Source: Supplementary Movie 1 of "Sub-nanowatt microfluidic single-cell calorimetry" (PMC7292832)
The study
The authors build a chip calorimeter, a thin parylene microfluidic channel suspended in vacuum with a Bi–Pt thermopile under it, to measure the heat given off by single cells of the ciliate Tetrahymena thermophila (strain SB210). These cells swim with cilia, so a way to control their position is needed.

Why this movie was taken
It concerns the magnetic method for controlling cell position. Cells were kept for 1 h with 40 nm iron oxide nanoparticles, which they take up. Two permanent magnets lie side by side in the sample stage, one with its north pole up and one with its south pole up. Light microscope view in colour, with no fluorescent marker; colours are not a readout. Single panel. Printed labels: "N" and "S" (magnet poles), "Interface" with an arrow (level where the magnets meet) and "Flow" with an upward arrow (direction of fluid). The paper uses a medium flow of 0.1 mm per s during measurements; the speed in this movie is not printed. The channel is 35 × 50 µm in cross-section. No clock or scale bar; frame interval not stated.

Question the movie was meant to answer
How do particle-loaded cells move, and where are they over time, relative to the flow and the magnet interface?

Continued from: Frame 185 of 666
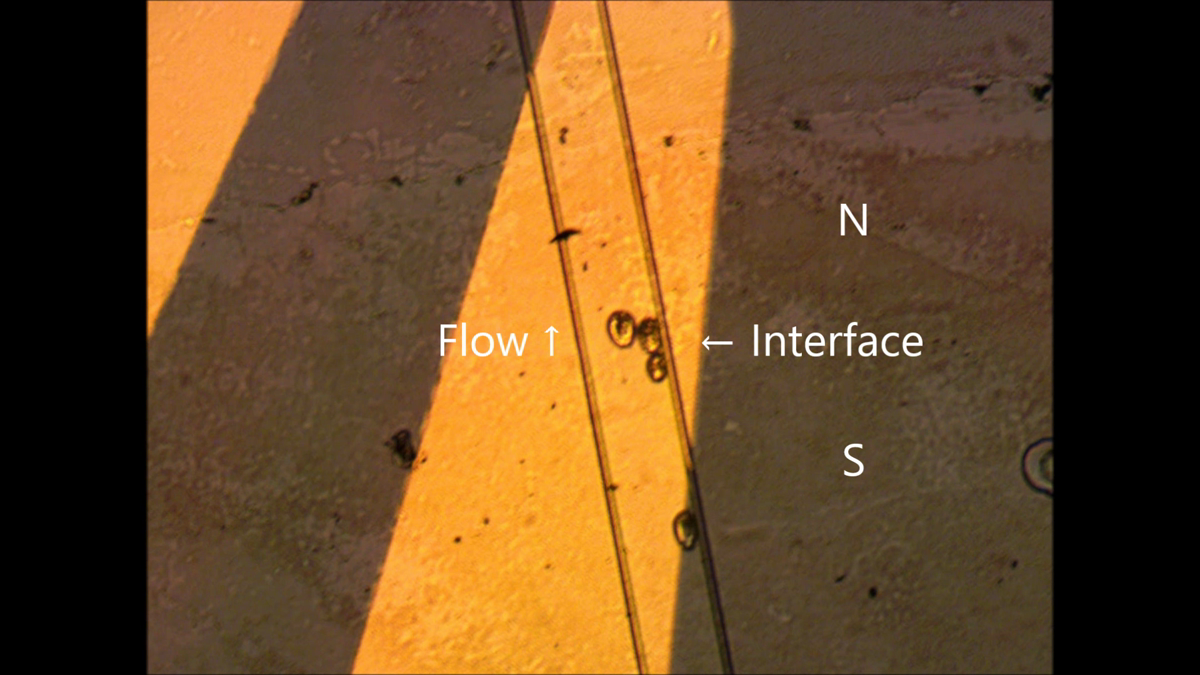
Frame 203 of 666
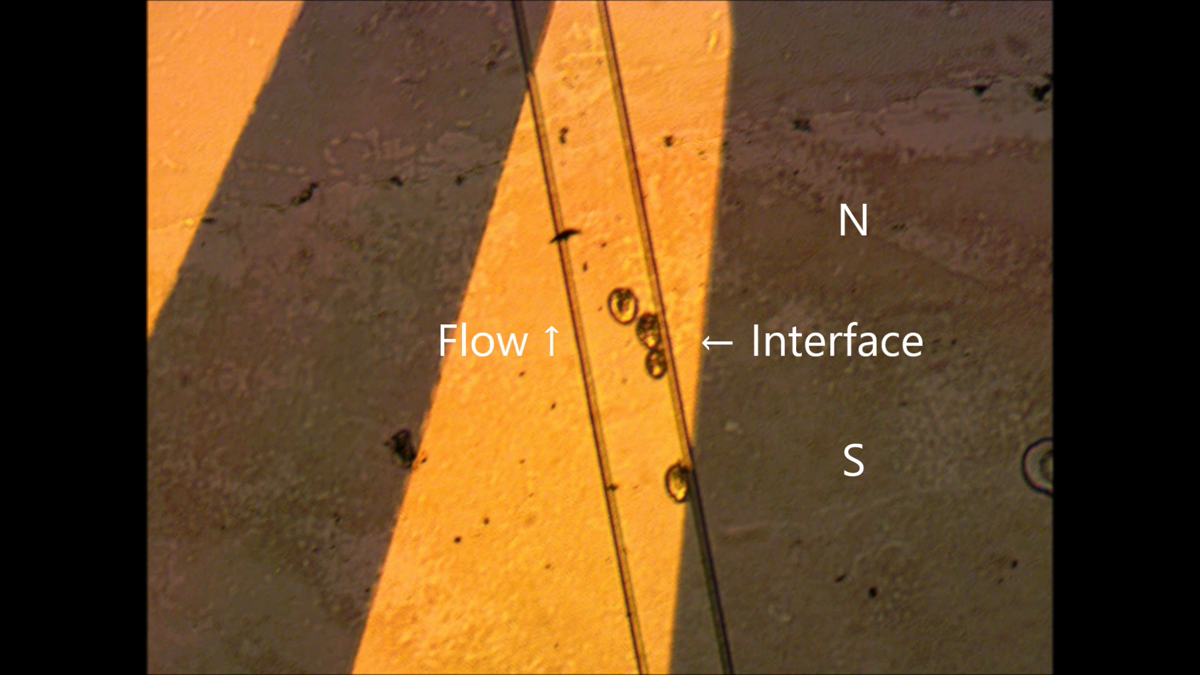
The third Tetrahymena continues past the interface, drifting about half a body length farther toward the N side, while the leader and small cell advance only about a tenth to a fifth of a length. All three remain in contact or nearly so, but the side-by-side cluster has drawn out into a slanting row. Flow or ciliary thrust probably carries the third cell forward, while iron load, wall friction or both hold back the two beside the wall. Its retained contact could be weak magnetic attraction, but slow sliding apart would look the same.

The fourth cell advances more than a body length, then nearly stalls over three lengths upstream. The third keeps moving during that stall, and barely moved when the fourth first advanced, so a shared flow pulse cannot explain this interval. A near-stop far from the interface also tempers my case for magnetic holding of the leader: wall friction or a change in swimming may suffice. The third cell shows no pull back toward the interface.

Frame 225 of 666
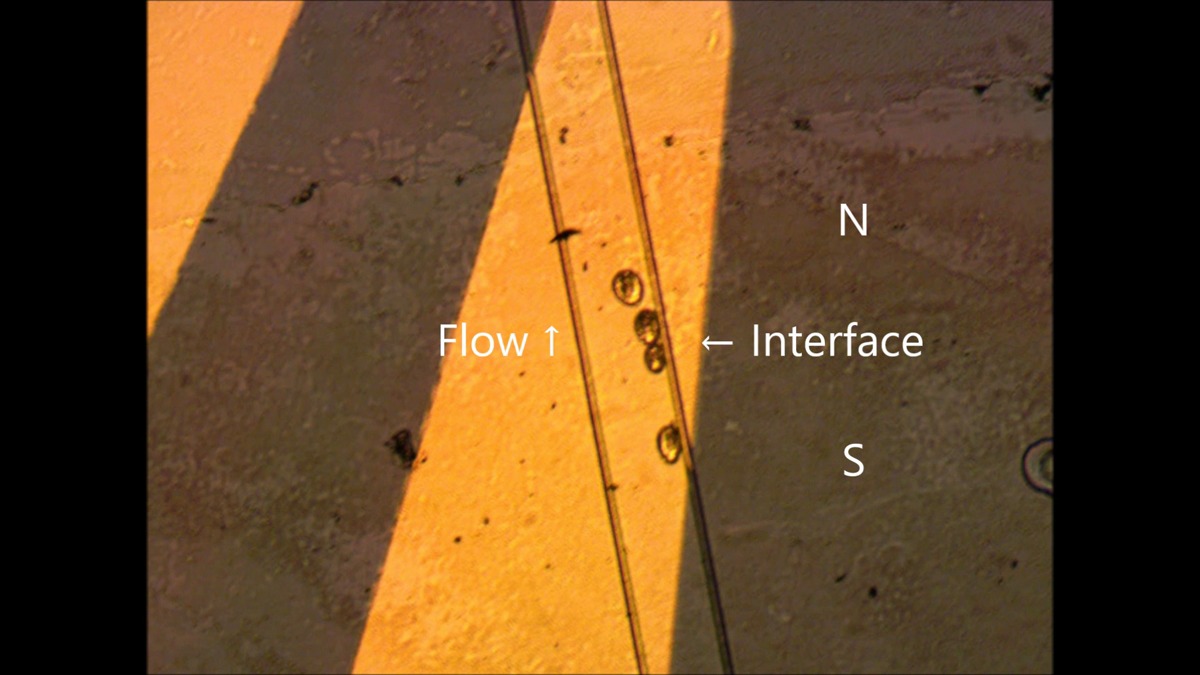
The third Tetrahymena keeps moving with the flow beyond the interface, while the leader and small cell stay near it and creep only about a tenth of a length. The third advances about half a body length, so its centre is now roughly one and a half lengths past the interface. It also swings back toward the wall, lining the three cells up along the channel and opening a narrow gap from the leader. Flow or ciliary thrust still outweighs any contact attraction or backward pull on its ingested iron. Its return wallward supports a shared sideways bias, perhaps magnetic, although its own steering could do this.

The fourth cell stays stalled against the wall at first, then turns slightly, comes off it and advances about one length. Release from wall friction therefore probably explains its restart, possibly started by its cilia. The third cell's steady drift throughout argues against a flow pulse. The leader and small cell's near-arrest remains compatible with both wall friction and magnetic holding.

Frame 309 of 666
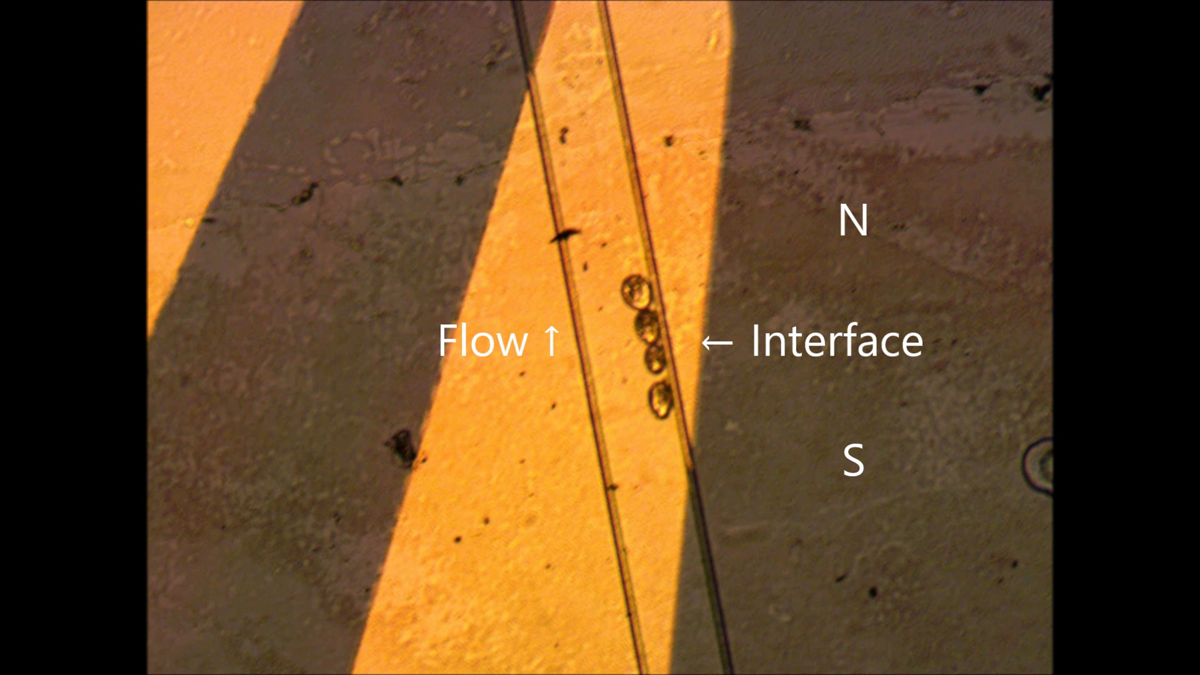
The third Tetrahymena gives the first clear sign of a pull back toward the interface. It drifts about a third of its length farther with the flow, hovers while slipping slightly back, then reverses by about 0.4 of a length, moves wallward and stops against the leader. The flow itself does not reverse or slacken: small particles keep drifting toward the N side at an unchanged pace, and the fourth cell, on the S side, still advances slightly. A cell moving upstream through steady flow fits magnetic force on ingested iron, drawing cells in from both sides.

Upstream swimming, or short-range attraction between iron-loaded cells, could also explain the return. The cell does not visibly roll during it, as a freely swimming Tetrahymena would (PMC8531007), which favours a pull over active swimming without proving it. The long hover before suggests a near balance with drag, which a move into slower flow nearer the wall could tip.

The leader and small cell hold still on either side of the interface, a stronger case for capture, though wall friction may help. The fourth cell covers about one length, mostly early, and slows just short of the row.

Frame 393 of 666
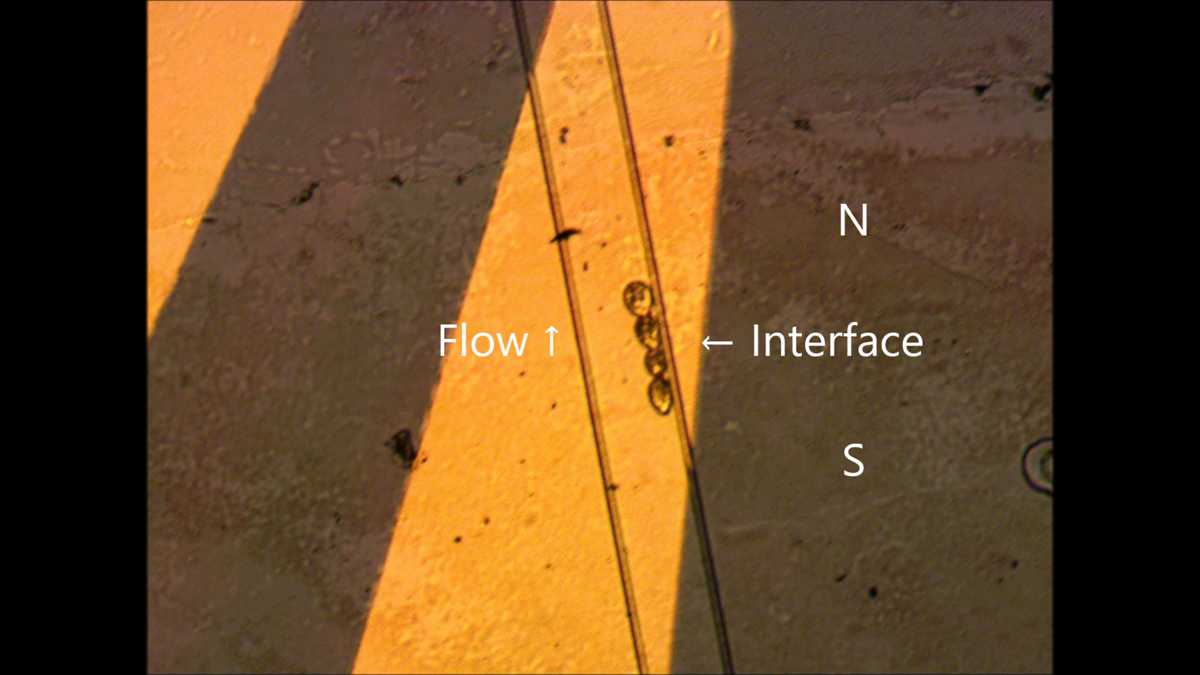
The four Tetrahymena cells have now packed into a single touching row centred on the interface, the strongest sign of magnetic capture so far. The fourth cell closes its gap by moving with the flow. The third first edges slightly off the leader, then returns against the flow by about a third of its length and presses back onto it. The leader and small cell also end up about a tenth of a length back toward the S side. After that, no cell visibly shifts.

Opposite movements converging on one place fit magnetic pull on ingested iron from both sides, and wall friction alone could not drive cells upstream. A weaker flow is not the reason: small particles still stream past the row toward the N side as fast as before, covering about one cell length every six frames, so the cells hold station in moving fluid. They are probably restrained rather than dead, although ciliary beating cannot be resolved and none of them visibly rolls.

The end-to-end row also weakens my earlier view that crowding outweighs attraction between cells, though the wall may help align them.

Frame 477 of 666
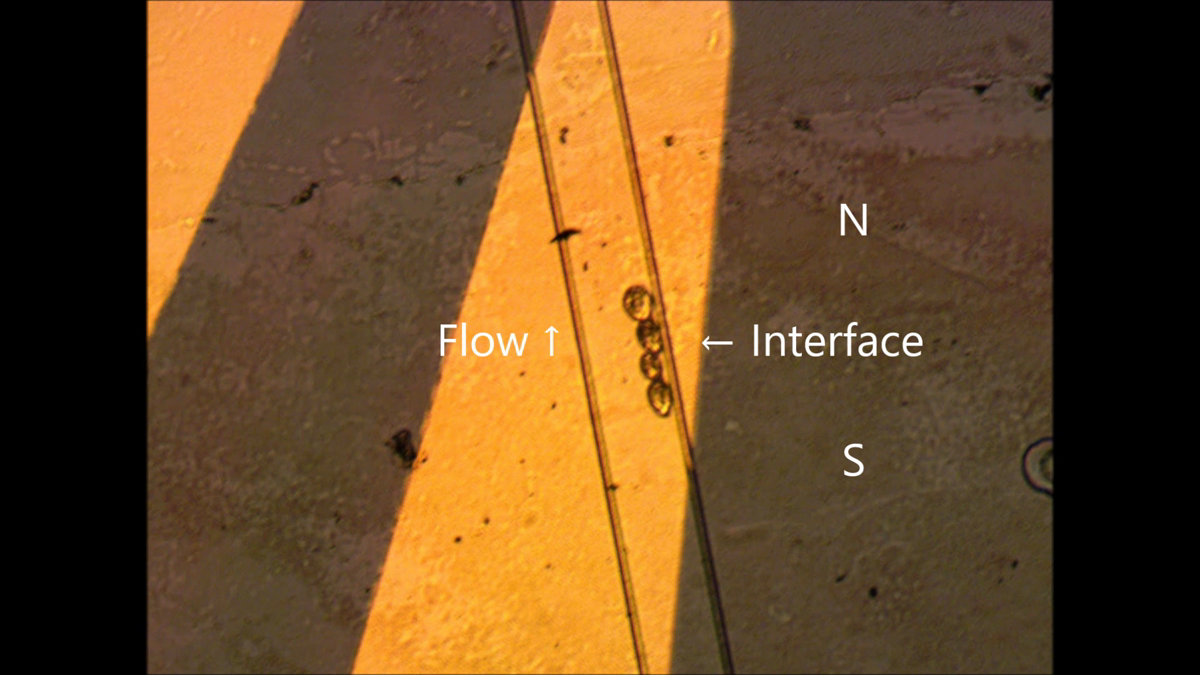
The magnetic trap keeps all four Tetrahymena at the interface but does not lock them in place. The third cell first eases downstream by about a fifth of a length, loosening the row. The three cells nearest the N side then slide back against the flow over about 25 frames, by roughly 0.5, 0.3 and 0.3 of a length, while the fourth, at the S end, barely moves. The row shortens, then partly spreads again, ending only about a tenth of a length upstream of where it began.

A drop in flow does not explain the slide: particles pass the cells toward the N side at a steady pace while the cells move the other way. Magnetic pull on ingested iron can drive such motion, but something must first upset the balance. A push by the third cell's cilia, or a shift into slower fluid near the wall or floor, are possible triggers; beating is not resolved, and no cell visibly rolls. Its neighbours would have to be pushed or drawn along, and the fourth, probably pulled toward the interface from the other side, serves as a stop. The shortening is at least partly sideways buckling, since the small cell edges off the wall; overlap or yielding of soft cell bodies may add to it. The standstill in the last note was therefore temporary.

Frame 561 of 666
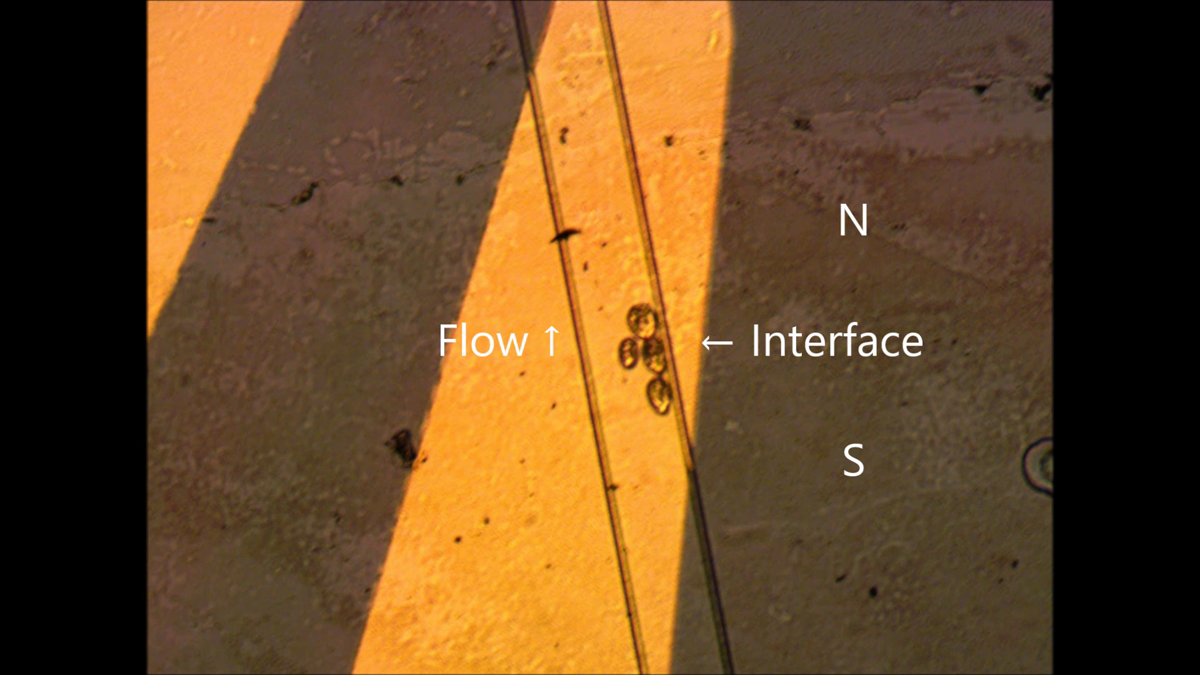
The trapped Tetrahymena rearrange from a row into a compact cluster at the interface, so they remain mobile while confined. The leader first moves about a quarter of a length upstream, leaving the third cell and crowding the small cell, which swings off the wall. The leader and small cell then drift back downstream. Later the third cell and leader move upstream together over about 20 frames, by roughly three quarters and half a length, leaving the small cell beside the leader. The third then eases back downstream by about a fifth of a length.

The leader's solo retreat suggests its own thrust or magnetic pull acts without a push. The larger joint retreat happens against undiminished flow: particles drift steadily toward the N side throughout it, in line with the small cell, which holds its place near mid-channel while they approach. Fluid drag alone would carry that cell away, and the side wall cannot be holding it, so magnetic pull probably restrains it, with possible help from the floor or its neighbours.

The leader ends slightly on the S side, perhaps pushed by the third cell or swimming. The fourth cell stays still even when a gap opens ahead, so my view of it as magnetically pressed against the row weakens; wall friction may hold it. The broken row also suggests that end-to-end attraction is weak.

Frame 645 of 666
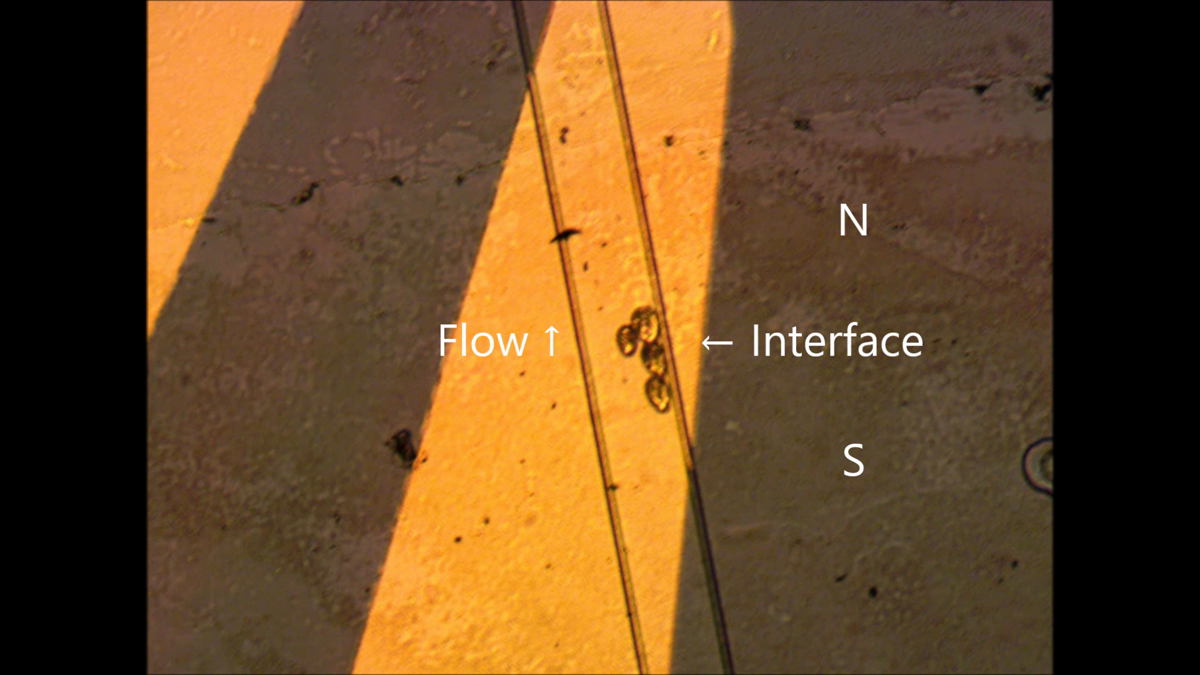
The four Tetrahymena stay trapped around the interface but keep jostling, so magnetic restraint confines them without freezing their individual movement. The third cell drops about a quarter of a length upstream, nudging the leader with it, and both then return downstream. The third later edges off again and falls back by about a fifth of a length, with the leader following slightly. Repeated return to almost the same place suggests a balance of drag and magnetic pull on ingested iron.

The small cell follows a partly different course: it first shifts downstream, slips back, then moves downstream again just as the third moves upstream, ending about level with the interface. These last opposite movements cannot come from a flow change alone. Its own ciliary thrust, or displacement by its neighbours, probably contributes; beating is not resolved.

The fourth cell scarcely moves, again compatible with wall friction. None escapes, but how much of the holding is magnetic remains untested without unloaded cells.

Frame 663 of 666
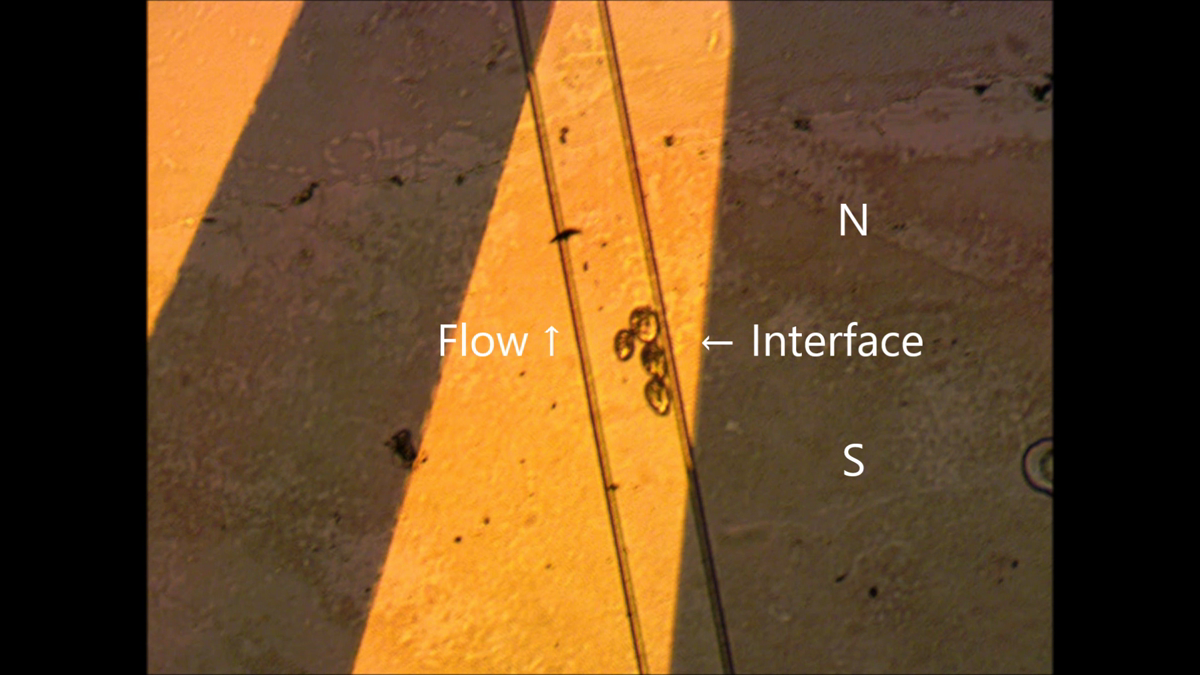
The four Tetrahymena remain confined at the interface and almost still, so the balance that holds them persists to nearly the end of the movie. The small cell slips about a tenth of its length upstream and slightly farther from the wall, and the fourth settles back by a similar or smaller amount early on. The third cell and leader show no lasting displacement. These shifts are barely above the frame-to-frame variation, so they cannot separate weak ciliary thrust from a small change in flow or crowding.

The small cell stays level with the interface although it no longer touches the wall at the side, so side-wall friction cannot be holding it directly. Magnetic pull on its ingested iron probably contributes, though contact with its neighbours or the channel floor could help.

Overall, the cells arrived with the flow, and the one that overshot came back against it. Position is therefore controlled to within a few cell lengths of the interface, but not cell by cell.

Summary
Tetrahymena normally swims with beating cilia and sweeps particles into food vacuoles, so the ingested iron oxide probably becomes a magnetic handle inside each cell. Flow then carries cells along, cilia may push them, and the magnets restrain them where field gradients are steep.

No cell is identifiable at frame 1. Two cells enter from the S side by frame 39, touch by frame 63 and creep along one wall toward the interface. The leader slows gradually and straddles the interface by frame 153. A third cell swings around the pair (frame 185), drifts about one and a half lengths beyond the interface, then returns against the flow by frame 309. A fourth cell joins from upstream, and all four form a touching row by frame 393. From about frame 440 they shift back and forth, rearranging into a compact cluster by frame 561. None escapes before frame 663. Beating cilia are not resolved, so active thrust remains inferred.

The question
The movie answers where the cells go clearly, but why they stay only partly. The cells travel with the flow from the S side (frames 39 to 153), slow at different places, gather around the interface and remain within about three cell lengths of it (frames 393 to 663). Small particles drifting in the channel act as tracers of the flow. From about frame 140 they stream toward the N side, mostly covering one cell length every five to eight frames, and each keeps its own steady pace. The fourth cell enters at about this speed, as a passively carried cell would, and the held cells then stay put while fluid passes them.

The best evidence for magnetic restraint is the third cell's return upstream (frames 265 to 285) and the later upstream slides (around frames 441 to 465 and 531 to 553), all while the tracers keep moving downstream. A drop or reversal of flow cannot explain these. The small cell also holds its place near mid-channel, off the side wall (from about frame 511). Floor friction, cell contact and upstream swimming could still contribute. The movie shows no unloaded cells and no magnet removal. Without a frame interval, speeds can be compared with the flow but not given in µm per s.

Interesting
First, no cell clearly outruns the flow, makes a turn-and-retreat or visibly rolls; the pattern inside each cell stays nearly the same for about a hundred frames at a time. Free-swimming Tetrahymena rolls about its long axis as it advances (PMC8531007), so these cells are probably not swimming vigorously. Iron load, magnetic alignment, floor contact or poor health could be responsible. I have low confidence in any one cause. High-speed imaging of cilia, comparing loaded and unloaded cells with and without magnets, would test it.

Second, the cells differ: the third overshoots while the leader and small cell stay near the interface. They may differ in vacuole number and iron content, or in thrust. The difference in behaviour is clear; its cause is uncertain. Measuring iron in individual cells after tracking them singly, with and without immobilised cilia, would help.

Third, the cells look small. If the visible walls mark the 35 or 50 µm dimension, the larger cells are only about 18 to 32 µm long and the small one about 13 to 22 µm, shorter than the roughly 50 to 65 µm reported for this species (PMC8531007, PMC5832702). Starvation or rounding could explain this, but so could a wider channel section here. Confidence is low; a scale bar and cell sizing before and after loading would settle it.

